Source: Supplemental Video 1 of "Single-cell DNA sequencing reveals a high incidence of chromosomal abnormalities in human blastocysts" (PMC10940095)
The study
The authors thaw surplus human IVF embryos donated for research, frozen at the morula stage, and culture them towards the blastocyst stage. They separate the trophectoderm (TE) from the inner cell mass (ICM) and sequence single cells to count chromosomes.

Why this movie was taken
Embryos were monitored in an EmbryoScope time-lapse incubator before biopsy, to follow and grade their morphology (expansion, ICM and TE) and measure their surface area. This is one of three example embryos (numbers 55, 4 and 29) whose copy number plots are shown; the caption does not say which. One unstained embryo is seen in transmitted light, single panel, in a culture-dish well (label "Well 9"), with no fluorescent marker. Images were taken every 10 min; the printed clock runs from 8.5 h to 30.1 h, and its zero point is not stated. No scale bar.

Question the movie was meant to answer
How do the form and size of this embryo change over time in culture after thawing, and how would its morphology be judged?

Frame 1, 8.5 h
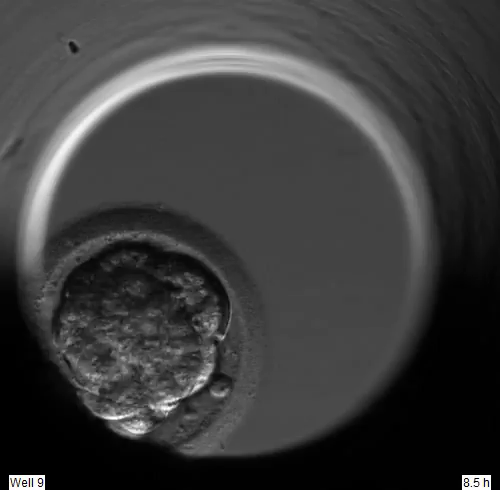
This is a human embryo at the step where a ball of cells becomes a blastocyst. In a compacted morula, E-cadherin junctions pull the blastomeres together. From other work, the outer cells polarise, seal their tight junctions and become trophectoderm, which pumps sodium inward so that water follows and a blastocoel opens. Enclosed cells form the inner cell mass. The fluid then stretches the trophectoderm and thins the zona pellucida, the glycoprotein shell. The movie tests whether this embryo, thawed after freezing as a morula, can still do this, and how its expansion, inner cell mass and trophectoderm would be graded.

At 8.5 h the embryo is still a dense, granular mass with no clear cavity. Most cell borders are blurred together, as expected of compaction, although a few rounded cells bulge from one side, so adhesion may be uneven or some cells may be left out. The zona is thick and unstretched, and the perivitelline space is wide on that side, where it holds a small round body, probably a fragment, extruded cell or polar body. A collapsed early blastocyst could look similar, because thawing often shrinks embryos; only re-expansion or new cavitation will tell. It is too early to grade either lineage.

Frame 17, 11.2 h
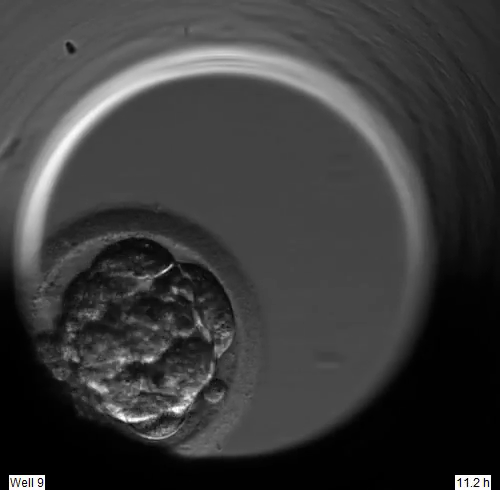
The embryo is remodelling its cell contacts without yet growing. By about 9.9 h the blurred mass has resolved into separate cells, and by 11.2 h large outer cells dome outward with sharp, refractile borders. Two explanations fit. Outer cells may be sealing into early trophectoderm while fluid gathers in small pockets between cells; in mouse embryos such microlumens precede a single blastocoel. Or adhesion may be loosening, a partial decompaction after thawing. The dark wedge-shaped area that appeared beneath the outer cells near 9.4 h did not grow into a lasting cavity, so pumping, if begun, is not yet retaining much fluid.

The main mass has also drawn away from the zona on one side, leaving granular cells or fragments behind from about 9.0 h. This supports incomplete inclusion of cells in the compacted mass, though they may have lain out of focus before. Overall size and zona thickness are nearly unchanged, so expansion has not started and neither lineage can be graded.

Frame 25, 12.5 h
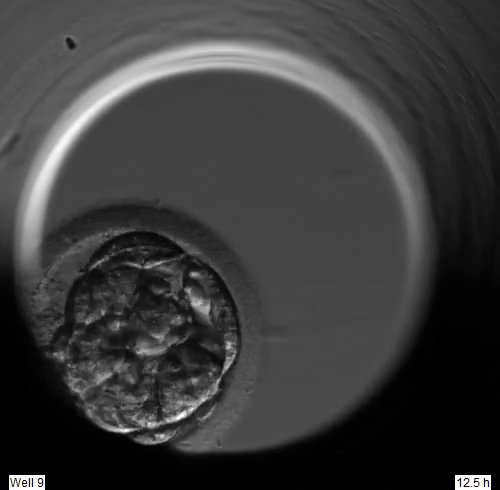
The outer cells now appear to be sealing and stretching around fluid, which favours early cavitation over the decompaction I considered at 11.2 h. A clear pocket opens beneath one outer cell by about 11.9 h, and it persists and lengthens through 12.5 h, unlike the earlier transient dark wedge. The cell over it thins from a thick dome to a curved sheet, the cap cell beside it flattens, and the notches between outer cells become shallower. Sodium pumping behind tight junctions would probably do this, with pressure and cortical tension spreading the cells, though changing cell overlap could mimic part of it.

The embryo is rounder and perhaps slightly larger. It has narrowed the perivitelline space on one side, where the small round body now looks flattened against the zona. The zona remains thick, so there is no real expansion yet. The rounded cells visible in the middle may be future inner cell mass, but neither lineage can be graded.

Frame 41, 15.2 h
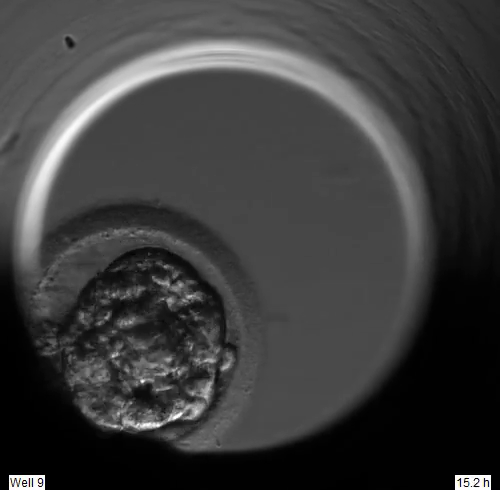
The embryo first inflated and then collapsed, which strengthens the case that it was holding fluid by 12.5 h. Up to about 13.9 h, pockets spread beneath the outer cells, stretching them into thin arcs, and the embryo filled most of the space inside the zona. Between 13.9 and 14.4 h it shrank abruptly from the zona and the outer cells rebounded into domes. By 15.2 h those domes had merged into a smoother, dense, granular mass with no obvious cavity.

Loss this fast probably means the young trophectoderm seal leaked, through weak junctions, a dividing cell or rising pressure, while actomyosin tension squeezed fluid out. Recompaction could also contribute, since cell borders blurred again. Human blastocysts often collapse and refill, so this alone does not show failure.

The reopened perivitelline space exposes excluded cells or fragments on one side and a small rounded body on the other, either debris or an extruded cell. The zona stays thick, and neither lineage can be graded.

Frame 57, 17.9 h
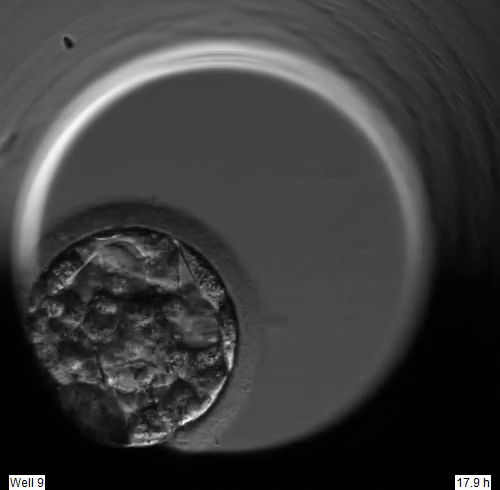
The embryo has refilled, so the collapse was reversible: its outer layer can evidently reseal and hold fluid. It swells fastest between about 15.7 and 16.5 h, nearly fills the zona by 17.0 h, then grows more slowly, gaining roughly half again in visible area. Probably sodium pumping draws water in faster than it leaks out, until contact with the zona starts to resist.

Outer cells flatten into a thin, smooth rim, as young trophectoderm does. Clear spaces open beneath them, crossed by straight, taut borders or strands, probably cell contacts stretched as separate pockets enlarge, but no single large blastocoel is distinct yet.

The small rounded body at the edge, which I called debris or an extruded cell, probably belongs to the outer layer, since it broadens and flattens into the rim. The excluded material opposite is now pressed against or hidden by the embryo. The zona remains thick, suggesting an early blastocyst; granular cells inside form no clear inner cell mass to grade.

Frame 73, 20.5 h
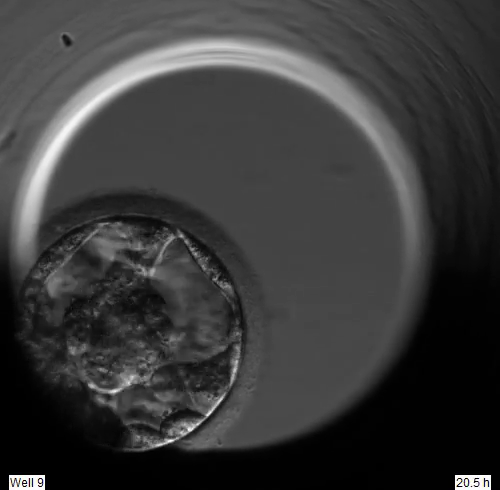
The embryo is turning its scattered fluid pockets into a blastocoel and separating its two lineages. From about 18.4 h, clear space widens around the central cells. Borders crossing the pocket on one flank fade by 20.0 h, leaving a broad fluid space by 20.5 h. Pockets are probably coalescing as pressure parts weaker contacts, although a wall could also have left the focal plane. An oblique border still divides off other spaces, so cavitation may be incomplete.

The granular cells draw into a rounded, sharply edged clump by about 19.7 h, a good inner cell mass candidate, though trophectoderm seen face-on could contribute. One taut strand links it to a junction in the outer layer, probably a stretched contact or cytoplasmic strand.

The outer cells are longer and thinner, with straight inner faces suggesting tension. Growth is steady: since 17.9 h the embryo has gained about 8% in diameter, or 17% in area, and the zona on the visible flank has thinned by roughly an eighth. Fluid pressure is therefore already stretching the shell. It looks like an early blastocyst beginning to expand, with few, large trophectoderm cells in view, so any grade remains provisional.

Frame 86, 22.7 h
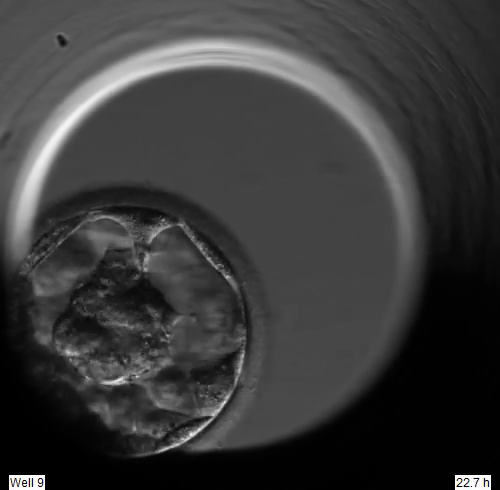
The blastocyst is enlarging its fluid spaces on both sides of the inner cells, so these hang increasingly from a narrowing neck of cells joined to the outer layer. On the flank opposite the broad cavity, a clear space spreads beneath the outer cells and gains a smooth arched border by 22.0 h. By 22.7 h two curved fluid fronts pinch the neck between them. Rising pressure is probably peeling weaker contacts apart while stronger adhesions hold. The taut strand I described at 20.5 h now looks more like one edge of this neck than a separate filament.

The inner clump stays cohesive and sharply bounded, tapering toward the neck, which strengthens the inner cell mass reading, though some cells could be trophectoderm seen face-on. The oblique border below it becomes less distinct, perhaps through continued coalescence or a focus shift.

Fluid gain keeps exceeding leakage: the embryo gains about 7% in diameter, or 14% in area, and the domed outer cells flatten further. The zona on the visible flank thins by about a quarter over these two hours, to around 60% of its width at 17.0 h. Pressure is thus stretching the shell as well as the trophectoderm, so expansion is under way. The few, stretched trophectoderm cells in view keep the grade provisional.

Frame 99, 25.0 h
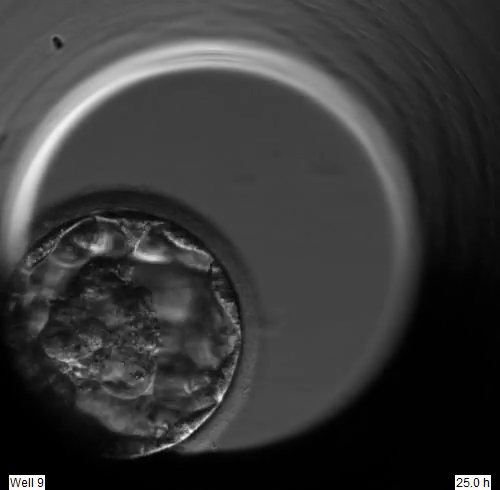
The blastocyst has lost fluid in a second, partial collapse and is already refilling. It keeps growing up to 24.4 h, adding about 16% in area since 22.7 h and stretching the visible zona to less than half its width at 17.0 h. Within the next ten minutes it pulls away from the zona along the cap near the neck. The zona itself recoils, nearly doubling in width by 24.7 h, and the area it encloses falls by roughly a sixth to a fifth. The shell had therefore been stretched elastically by fluid pressure. By 25.0 h the gap at the cap has largely closed, but the embryo is still slightly smaller than at 22.7 h. Unlike the first collapse, this one spares the main cavity, so the leak was probably brief or quickly resealed.

Just before it, the long outer cell beside the broad cavity thickens, and by 24.4 h two rounded bodies occupy its place. This may be a trophectoderm division, which could locally weaken the seal, although one cell contracting or a neighbour entering focus could look similar. As tension falls, other outer cells bulge inward and the neck shortens.

The inner cells begin to shift before the collapse, from about 23.9 h, from a tapered clump to a broader, lumpy mass with some rounded cells visible. They stay together, so the inner cell mass reading holds.

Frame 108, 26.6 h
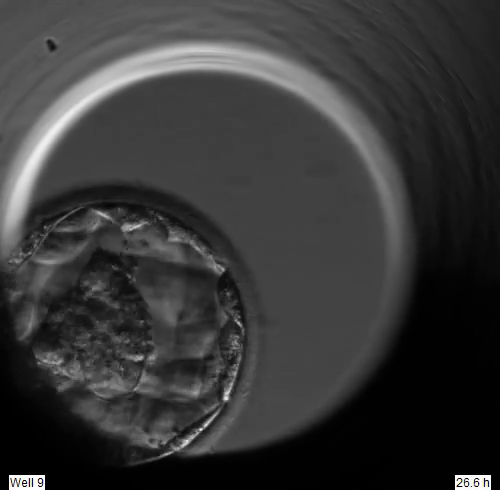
The blastocyst is recovering from its second collapse, so pumping again outpaces leakage. It grows steadily rather than in a jump, adding about 14% in area since 25.0 h. It is now larger than at 22.7 h, though still a little below its peak at 24.4 h. The outer cells along the cap flatten against the zona as fluid pressure stretches the trophectoderm. The zona on the visible flank thins again by about a third, almost to its narrowest width before the collapse. This repeat shows that the shell yields and recoils with the fluid inside it, and that expansion is well under way.

The inner cells regain a tapered shape between about 25.8 and 26.1 h, and by 26.6 h their border facing the broad cavity is smooth. Tighter adhesion and cortical tension could pull them together, which strengthens the inner cell mass reading. Clear space now separates their tip from the cap. The neck I described may therefore have been a temporary contact, now parted or out of focus; the lasting attachment probably lies elsewhere.

Beside the broad cavity, two adjacent outer cells thicken into lens shapes from about 26.1 h. They could be daughters of the suspected division, though local contraction could look the same.

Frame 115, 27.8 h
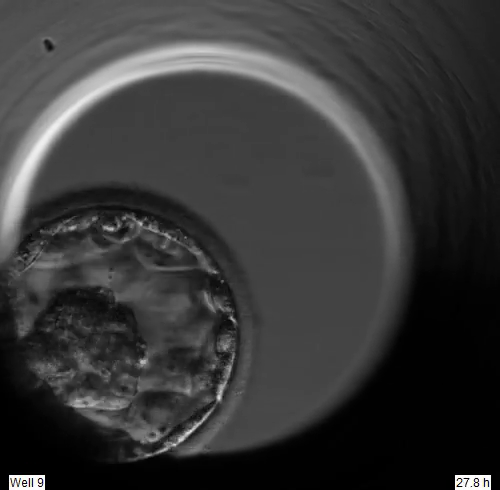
The inner cell mass is drawing itself into a compact clump and letting go of its last link to the cap. Its tapered end shortens gradually to about 27.5 h, leaving a small knobbly tip pointing toward the outer layer. By 27.6 h the tip has pulled back and the clump is rounder and denser. Adhesion and cortical tension among the inner cells probably outcompete a thinning contact. A faint row of granules still spans the gap at 27.8 h, perhaps a remnant of a cytoplasmic strand, so the neck I thought might have parted by 26.6 h may have stayed partly tethered.

The tip recoils in the same ten minutes as a third, mild fluid loss. By 27.5 h the blastocyst had regained its earlier peak size and the visible zona was again under half its width at 17.0 h, as in an expanded blastocyst. At 27.6 h the embryo abruptly loses about 8–10% of its area, the zona contracts around it, and cap cells bulge into the cavity as thick, rounded profiles. Because the shell shrinks too, this is a real volume loss rather than only a focus shift. Falling pressure probably slackened the trophectoderm and may have helped the tip retract. The broad cavity survives, and a cohesive inner cell mass is now easier to grade.

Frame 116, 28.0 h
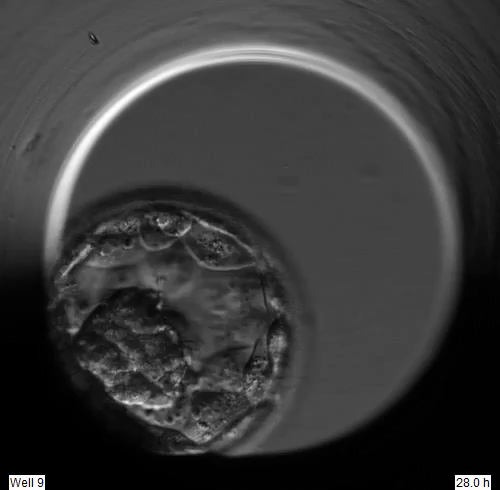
The blastocyst shows no further fluid loss that can be detected over these ten minutes, so the third leak has probably slowed or stopped. The cavity stays open, and the cap cells remain thick with rounded inner faces, as expected while pressure is still low and cortical tension rounds them up. The dish also shifted and the focal plane changed. The newly crisp borders, and the apparent wider gap between some outer cells and the zona, may therefore be revealed by the new plane rather than formed.

The new view helps grading. The inner cell mass is one cohesive clump, but its lobed surface and visible internal borders show that it is less uniformly fused than its dense profile suggested at 27.8 h. The granules at its tip persist, so a fine tether may remain. The trophectoderm in view consists of few, large, uneven cells, some granular and one tapering into the cavity, which suggests a looser epithelium. The embryo is now below its peak expansion, so an expansion grade taken here would understate what it reached half an hour earlier.

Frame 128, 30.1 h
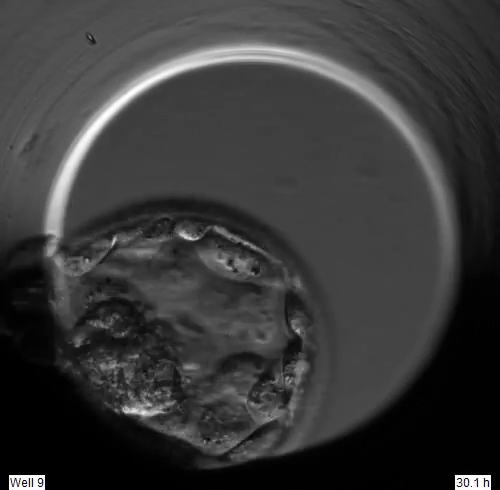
The blastocyst has stopped leaking, refilled, and apparently begun to herniate through its zona, an early step in hatching. The thick cap cells flatten gradually while the cavity widens, and the embryo gains about 5% in diameter by 29.2 h, as expected when pumping again stretches the trophectoderm. A faint dark edge shows beyond the flank near the inner cell mass at 29.6 h, is a distinct bulge by 29.7 h and is much larger by 30.1 h, with outer cells drawn toward its base. As the bulge appears, the cap and its zona drop inward together in one ten-minute step, and the whole embryo then shifts away from that flank. Escaping tissue could both relieve the shell and push against the well wall, though simple rolling could add to the movement.

Pressure is probably pushing trophectoderm through a gap. Repeated stretching of a thinned zona may have contributed, but an exit at one spot also fits a local weak point or a laboratory-made opening. The bulge and its exit are too dark to decide or to identify the cells.

The inner cell mass loses its tip and becomes broader, with more separate lobes, perhaps pulled or loosened near the outlet. It no longer looks tethered to the cap. Beside the broad cavity, the tapering outer cell rounds up by 30.1 h, through contraction or possibly early division.

The form now suggests a hatching blastocyst with a loosely packed inner cell mass and few, uneven trophectoderm cells. Such a grade describes morphology, not chromosome content.

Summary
A blastocyst forms when outer cells seal into trophectoderm (TE) and enclosed cells become the inner cell mass (ICM). From other work, the TE pumps sodium inward, water follows, and the growing cavity thins the zona (PMC10546075). Size reflects the balance between pumping, leakage, cell tension and zona resistance.

This thawed embryo began as a dense, cavity-free mass at 8.5 h. Its outer cells domed by 11.2 h and spread over fluid pockets from about 11.9 h. It collapsed from 14.0–14.2 h, losing about a quarter of its visible area, was dense at 15.2 h, and had refilled by about 17.0 h. The pockets then appeared to merge into a broad cavity by 20.5 h, while inner cells gathered into a clump hanging from a neck by 22.7 h. Between 17.9 and 24.4 h the embryo gained about half again in area, and the visible zona thinned to less than half its width at 17.0 h. Two partial collapses followed, each starting within ten minutes (24.4–24.6 h and 27.5–27.6 h). The zona recoiled each time and the embryo then refilled. The ICM tip retracted during the third collapse. From about 29.6 h a dark bulge appeared outside the flank, probably herniating TE.

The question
The movie answers partly. The embryo changes from a compacted mass (8.5 h) to an early blastocyst (about 20.5 h), an expanded one with a stretched, thinned zona (24.4 h, and again at 27.5 h), then a probably hatching one (30.1 h). Growth is steady between collapses but interrupted by three of them, so an expansion grade depends on the hour chosen. Morphology at 30.1 h suggests a cohesive but loosely packed, lobed ICM and few, uneven TE cells, roughly intermediate ICM and low-to-intermediate TE quality. The 22.7 and 26.6 h frames show a more compact ICM. The dark well edge hides part of the embryo, and one focal plane without a scale bar limits area and cell counts. Collapse is linked statistically to fewer euploid embryos (PMC10546075), but morphology here cannot reveal this embryo's chromosome content.

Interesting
1. Repeated collapse and refilling. The TE seal may fail briefly and recover; before the second collapse an outer cell possibly divided. The collapses are clear, the division link speculative. The paper's two other example embryos also shrink and refill, so this is not unique to this embryo; pooled studies report collapse in 37% of human blastocysts (PMC10546075). Live membrane and DNA dyes with a fluid tracer could show whether leaks open at dividing cells; lowering contractility would test the role of tension.

2. Cells beside the main mass. Granular material was left against the zona from about 9.0 h, and later hidden. It could be excluded cells or simply fragments. In another study, most cells excluded from human blastocysts had lost chromosomes (PMC5575028). I am moderately sure of the separation, unsure of its identity. It could be recovered and sequenced separately from ICM and TE.

3. An elastic zona, then a local bulge. The zona thins as fluid accumulates and thickens within minutes when it leaks, so its width reports pressure as well as stage. The thinning here is comparable to the roughly 50% reported between full blastocyst formation and biopsy (PMC11595650). The bulge may use a stretched weak point or a laboratory-made opening, and the nearby ICM loosens at the same time. I am confident of the thinning and recoil, fairly confident of the bulge, less of its cause. Handling records, focal stacks and membrane labelling would identify the opening and cells; comparing embryos with and without openings would test its effect on the ICM.

